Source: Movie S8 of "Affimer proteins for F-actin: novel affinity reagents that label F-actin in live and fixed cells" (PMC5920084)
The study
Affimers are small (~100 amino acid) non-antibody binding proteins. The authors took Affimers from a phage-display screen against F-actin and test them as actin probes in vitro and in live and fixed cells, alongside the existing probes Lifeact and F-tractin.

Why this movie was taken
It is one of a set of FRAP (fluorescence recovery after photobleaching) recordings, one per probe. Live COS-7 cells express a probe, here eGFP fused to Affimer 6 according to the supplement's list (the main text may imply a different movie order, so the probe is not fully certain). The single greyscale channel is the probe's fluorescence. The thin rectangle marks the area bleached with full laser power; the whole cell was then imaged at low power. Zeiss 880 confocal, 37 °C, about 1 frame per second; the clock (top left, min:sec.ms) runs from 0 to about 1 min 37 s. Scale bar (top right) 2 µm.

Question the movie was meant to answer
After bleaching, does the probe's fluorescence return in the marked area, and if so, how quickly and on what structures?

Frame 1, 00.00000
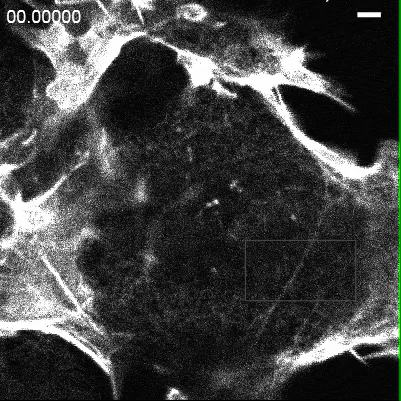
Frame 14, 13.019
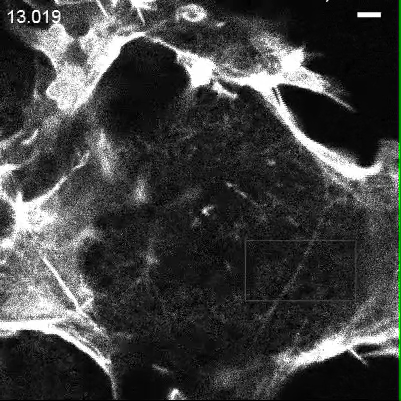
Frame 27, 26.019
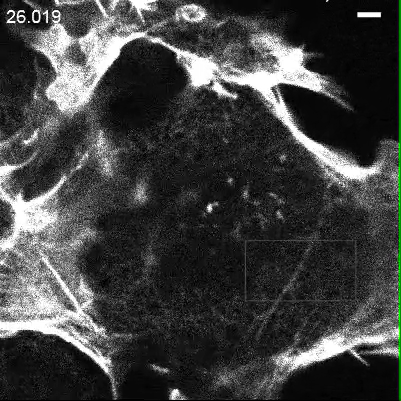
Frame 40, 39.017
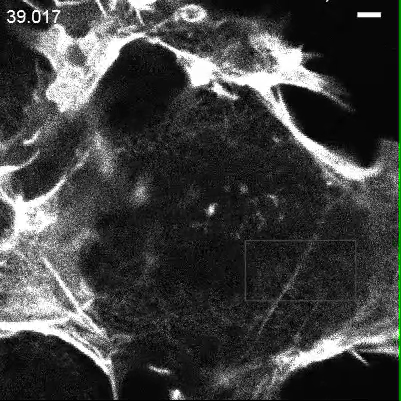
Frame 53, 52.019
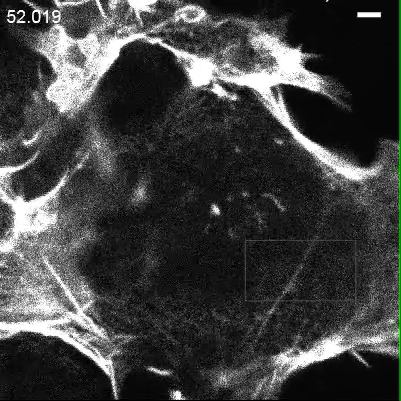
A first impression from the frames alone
The haze recovers as slowly as the fibre, so it may be mostly bound probe and not free cytosolic probe. Frames: at 2 s the haze in the marked area is nearly black, it is partly back at 5 s and close to its surroundings by 13-16 s. The notes measured about the same half-time (about 7 s) for haze and fibre. Established: a free protein of about 40 kDa normally crosses a few micrometres of cytosol in about a second or less. Inference: the haze may be probe bound to a fine cortical mesh, or probe whose diffusion is slowed by repeated binding. The fibre's recovery could then be limited by transport through a field of binding sites, and the half-time would not be an off-rate.

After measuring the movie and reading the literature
Background glow around actin fibre is mostly bound probe
In one cell, the faint glow beside an actin fibre came back over about six seconds after bleaching, as slowly as the fibre and evenly from edge to centre, so most of it is probably probe exchanging on fine actin, although the deciding test with free fluorescent protein was never made.

First, what is missing: no eGFP-alone bleach, no series of bleach sizes, no latrunculin. The cause is therefore inferred, from one cell.

A free probe should refill a patch a few micrometres across in about a second (established knowledge). Here the haze beside the fibre fell from 27 to 12 grey levels and returned with a half-time of 5.0-6.4 s by fit window; the fibre took 6.0-6.6 s. Haze more than 3 µm away is the same, so it is not fibre blur. The observation stands.

The reader offered two readings: haze is bound probe, or its movement is slowed by repeated binding, so that the fibre's half-time reflects transport. Transport fills a patch from its edges; exchange fills it everywhere at once. Here edge and centre recover in 5.6 and 5.9 s with overlapping intervals, and the missing signal keeps its shape as it shrinks. Diffusion matched to the overall time predicts a gradient that is absent. A uniform rate fits better, though not perfectly (chi2 357 v 1534, 180 points). The method detects planted diffusion in 16 of 16 runs, underestimating it. So transport is not the likely main limit in this cell. That does not prove an off-rate.

Comparison with four other movies, one cell each, is mixed. Three similar-sized Affimer fusions have haze half-regain of 5, 114 and 66 s: haze speed follows the binder, as bound probe should. Haze is within about 15% of its fibre in 3 of 4 others, but in F-tractin it is twice as fast (7 v 14 s), and early haze regain is quicker in 3 of 4, so some freer share is likely. Recovery is even in Lifeact and F-tractin, but edge-first in Affimers 14 and 24 (84 v 120 s; 60 v 76 s). The reader's transport worry may thus apply to those two, where it was not proposed. I do not extend the even recovery beyond the cells showing it.

About a quarter of the haze at most remains a second after the bleach, bounding the free share if the black level is right.

The source paper shows this cell as Affimer 6 and plots its curve, reading half-times as lifetimes on F-actin. Fibre fills 6% of the box, so a whole-box curve is mostly haze. Reaction-limited recovery is textbook theory. mCherry-actin recovers more slowly, so filament turnover alone is unlikely to set this rate.

Limits: overshoot, fibre drift, top edge 4.0 v bottom 6.8 s, faster recovery just outside the box. A modest result: the haze is probably mostly actin label, and in this cell the exchange reading survives.

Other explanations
1. Transport-limited recovery through binding sites (the reader's second inference): about 20% for this cell. FOR: diffusion at D about 0.75 µm²/s matches the overall time; edge-first recovery in Affimers 14 and 24, haze and fibre alike (Affimer 24 fibre 58 v 100 s), shows transport or rebinding may matter for tighter binders (2 of 4 other movies). AGAINST: it predicts 0.43 at edge v 0.31 at centre at 5 s, observed 0.44-0.49 throughout, and a broadening border, not seen. Coupled diffusion-binding fits worse, approaching the rate-only fit as the free pool and its mobility grow (477 at free share 0.2, D 40). Exchange along the optical axis untested.
2. Free probe slowed only by a thin or crowded region: about 5%. AGAINST: the Affimer comparison and the even recovery.
3. Mixed haze, bound plus a substantial free or weakly bound share: about 20-25%, compatible with 'mostly bound' at its lower end. FOR: frame-3 residue higher in haze than fibre (0.28 v 0.17 here); quicker early haze in 3 of 4 others.
4. Blur from the fibre: under 5% here (same beyond 3 µm). More possible in the dense Affimer 14 network; F-tractin haze far from fibres is quicker still (5 s).
5. Plane drift or display scaling as the cause: under 5%; reference nearly flat in frames 3-20 and Figure 7B shows a similar corrected curve. Drift does explain part of the overshoot.
6. Outer zone as diffusion during the bleach or laser spread: cannot tell. Lifeact and F-tractin are depleted much farther out (0.52 and 0.65 beyond 25 px v 0.92 here), but bleach gaps were longer.

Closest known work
Nearest opened: PMC5920084 (source; passages and Figures 4, 7, 8, 10). Same movie and box-average recovery. Left as new: the haze/fibre split, the edge/centre test, and that the box is mostly haze.
PMC8205911 (opened, passages): FRAP theory; reaction-limited recovery F = 1 - v_eq·exp(-koff·t) when free diffusion is fast, effective diffusion otherwise, with a warning against exponential fits to diffusion-based recovery. Same principle; no actin probe.
PMC7688639 (opened, passages): utrophin actin-binding domains, FRAP on HeLa stress fibres (about 1 µm spot, LSM 880) plus single-molecule dwell times; fibres only in the passages read.
PMC6451077 (abstract only): pixel-based FRAP model with diffusion, binding and multiple bleach frames; the proper tool here.
PMC9639824 (abstract only): stress-fibre FRAP with advection and reaction.
In 8 searches of titles and abstracts no paper splitting Affimer recovery into haze and fibre was seen; that is weak evidence of absence.

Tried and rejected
Fibre spill-over (mask moved out to 35 px). Diffusion, diffusion plus rate, and coupled diffusion-binding with free share 1-40% and D 5-40: none beat a uniform rate. Black levels 0, 7, 10: same ranking. Normalising by unbleached fibre ends gave 4.1-6.0 s, but the ends drift. Exponential fits to Affimer 24 haze failed and Affimer 14 centre was poorly constrained (103±18 s, edge 44±5), so regain times with tile bootstrap were used. First attempt at that script failed on syntax. The idea that haze matches fibre and fills evenly in every probe was dropped after a check.

